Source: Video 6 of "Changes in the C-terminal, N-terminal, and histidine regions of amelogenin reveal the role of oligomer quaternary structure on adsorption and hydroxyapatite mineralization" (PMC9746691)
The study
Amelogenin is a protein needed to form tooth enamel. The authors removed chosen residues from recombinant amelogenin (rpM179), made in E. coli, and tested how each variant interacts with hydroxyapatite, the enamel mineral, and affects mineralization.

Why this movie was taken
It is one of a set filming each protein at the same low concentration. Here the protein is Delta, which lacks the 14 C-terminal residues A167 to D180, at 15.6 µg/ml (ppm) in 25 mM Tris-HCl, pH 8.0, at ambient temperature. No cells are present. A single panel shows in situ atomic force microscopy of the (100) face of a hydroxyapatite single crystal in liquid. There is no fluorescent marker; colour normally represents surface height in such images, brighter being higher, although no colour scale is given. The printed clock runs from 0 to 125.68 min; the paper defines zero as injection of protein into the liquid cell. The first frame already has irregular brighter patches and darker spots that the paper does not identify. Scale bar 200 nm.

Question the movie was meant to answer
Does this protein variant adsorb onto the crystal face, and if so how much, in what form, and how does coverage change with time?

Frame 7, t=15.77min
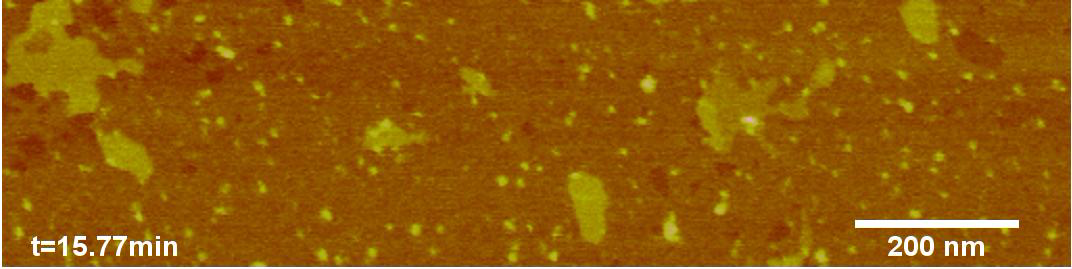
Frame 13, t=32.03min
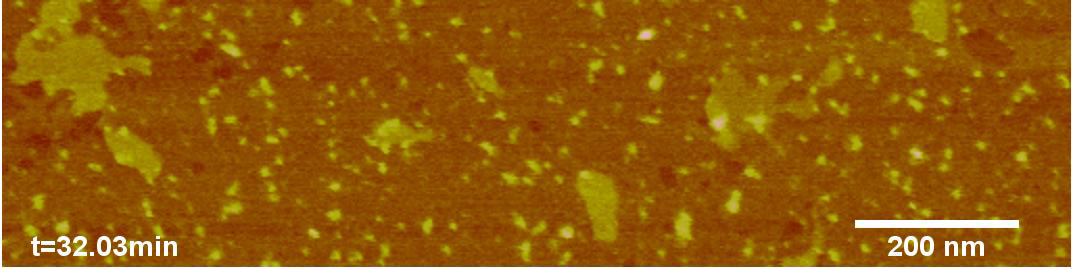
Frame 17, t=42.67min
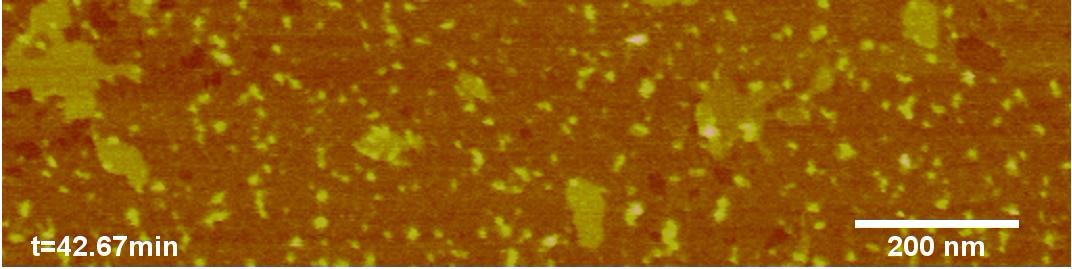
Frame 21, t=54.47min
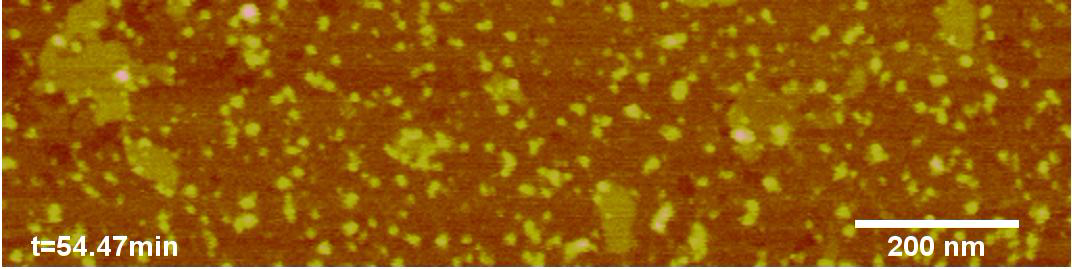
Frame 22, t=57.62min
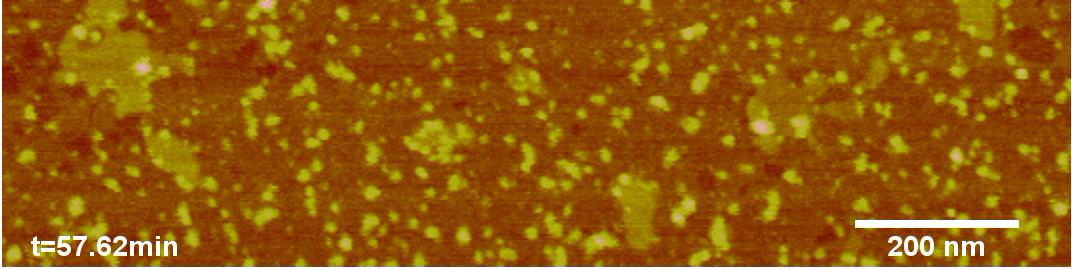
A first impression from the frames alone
Repeated tall-assembly landings in one small neighbourhood. Seen: three separate tall Delta assemblies appear in this small area. One is there by 4.87 min, a second by about 45-48 min and still present at 81.10 min, and a third by 86.53 min. Measured by eye against the largest island, they occupy different positions only a few tens of nm apart in a field over 1 µm long. Inference: the spot may be a preferred capture site, either a local mineral defect or charge patch near the pits, or protein already bound that recruits more. The notes treat each landing separately and do not discuss the clustering. With about a dozen tall landings in all, chance is possible.

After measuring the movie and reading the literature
Three tall protein clumps land close together
Three of nine tall clumps of a shortened tooth-enamel protein landed within 60 nm of one another on a single mineral crystal over about 80 minutes, but the area around them collected less protein than most of the crystal, so chance is the likeliest reason.

The deciding experiment, several Delta crystals with pits and charge mapped before protein, does not exist in this set, and the local test that could be run speaks against a capture site.

Amelogenin lacking its C-terminal tail binds hydroxyapatite weakly, levelling near 22% coverage, mostly as low oligomers averaging 2.2 nm, with a few much taller assemblies. The first reader noticed three tall assemblies reaching one small spot and suggested that the spot captures them. The arrivals are real: 3 of the 9 tallest objects in this one movie. After masked registration, A appears at frame 3, B at 18 and C at 32, about 35 to 60 nm apart. They are not one particle misplaced by drift, since B and C share frame 33, B at the field edge, and B is seen again in frames 37-38.

The closeness is not securely beyond chance. Counting only the very tallest gives P 0.0015 to 0.035; including moderately tall ones gives 0.12 to 0.33. Both the height cut and the spot were chosen after looking. Landing-by-landing mean distances give 0.08 to 0.15.

The area does not gather protein generally. With the three assemblies' footprints removed, the surroundings end at 13.5% coverage against a field mean of 24.6%, the 2.6th percentile. Dense patches exist only at the assemblies themselves. Pits in the area may lower this figure. B's spot was ordinary beforehand (68th percentile); C's was already well covered (89th). Only 1 of 3, A, touches a pit margin.

In the H3 movie, 57 landings do fall closer to earlier ones than chance, but the excess is not significant beyond 24 nm (P=0.10), so it looks like attachment to existing clusters. Ordinary Delta oligomers show no attraction to earlier arrivals (n=165 and 148). Wild type supplied 1 scored tall landing; two other movies cover too quickly.

A side result: 6 of 9 tall objects fell below half their peak brightness while in view, 2 stayed tall, and B was tall when last seen. This fits flattening or disassembly, which the paper attributes to earlier work, but tip compression or loss of material would look similar, and footprint growth at A was not unusual enough to prove spreading.

The paper reports small clusters, wider Delta and H3 assemblies and cooperative binding. The remaining novelty is three mapped landings, best read as a chance grouping within known behaviour.

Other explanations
1) Recruitment by protein already bound (about 15%). For: C's spot was already 0.447 covered; H3 landings lie closer to earlier ones (54.7 vs 76.4 nm, n=57). Against: the H3 excess drops to P=0.10 beyond 24 nm and P=0.13 beyond 32 nm, whereas Delta spacings are 34-60 nm; ordinary Delta oligomers show none (n=165, P=0.53; n=148, P=0.62); low coverage between the assemblies.
2) Fixed defect or charge patch near pits (about 10%). For: 1 of 3 (A) is about 2 nm from a pit edge. Against: 2 of 3 (B, C) are 26 and 31 nm from one, when half the field lies within 30 nm, on ordinary-looking terrace; ordinary oligomers avoid the area. A site specific for large aggregates cannot be excluded.
3) One particle moved by drift or tip (under 3%): B and C coexist in frame 33. A tip-carried fragment forming C is not excluded.
4) Display scaling (under 3%): objects are local and change independently; but the height cut decides which count and islands lift objects on them.

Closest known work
PMC9746691 (opened): nearest known, the source of this movie. Same: clusters, wider Delta and H3 assemblies, cooperative binding from bulk coverage, nanosphere disassembly. Left as new: only the event-by-event positions of 3 landings, not shown to be non-random.
PMC11241403 (opened): cytochrome c on montmorillonite; already adsorbed globules facilitate adsorption of new ones, emerging above about one-third coverage. Different protein and mineral, inferred from bulk isotherms.
PMC4324961 (opened for cluster terms only): real-time AFM of cytochrome c; no matching passage.
Tao et al. 2015 Langmuir 31:10451 (not opened; not found in PMC): by title, disassembly of amelogenin adsorbed on HAP (100), likely precedent for the flattening.

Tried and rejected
First registration locked onto the printed overlay; discarded for a check. One script gave no output; rerun leaner. Pit preference: 1 of 3 only. Time-space (Knox) test on tall landings: H3 16 vs 19.1 expected, P=0.83; Delta 0 vs 0.5. Ordinary Delta oligomers gave a weak Knox excess (319 vs 308.9, P=0.014) without nearest-neighbour effect; not relied on because visibility and broad coverage differences were not modelled. Earlier statement that the neighbourhood is densely covered: withdrawn, since with the three discs removed it is at the 2.6th percentile. A's footprint growth as proof of spreading: early gain is 84.8th percentile of the field and no spot had matching early cover (0 matches); weak. C's gain is at the 99.1th percentile of 544 overlapping matched samples, but C's own landing supplies it.

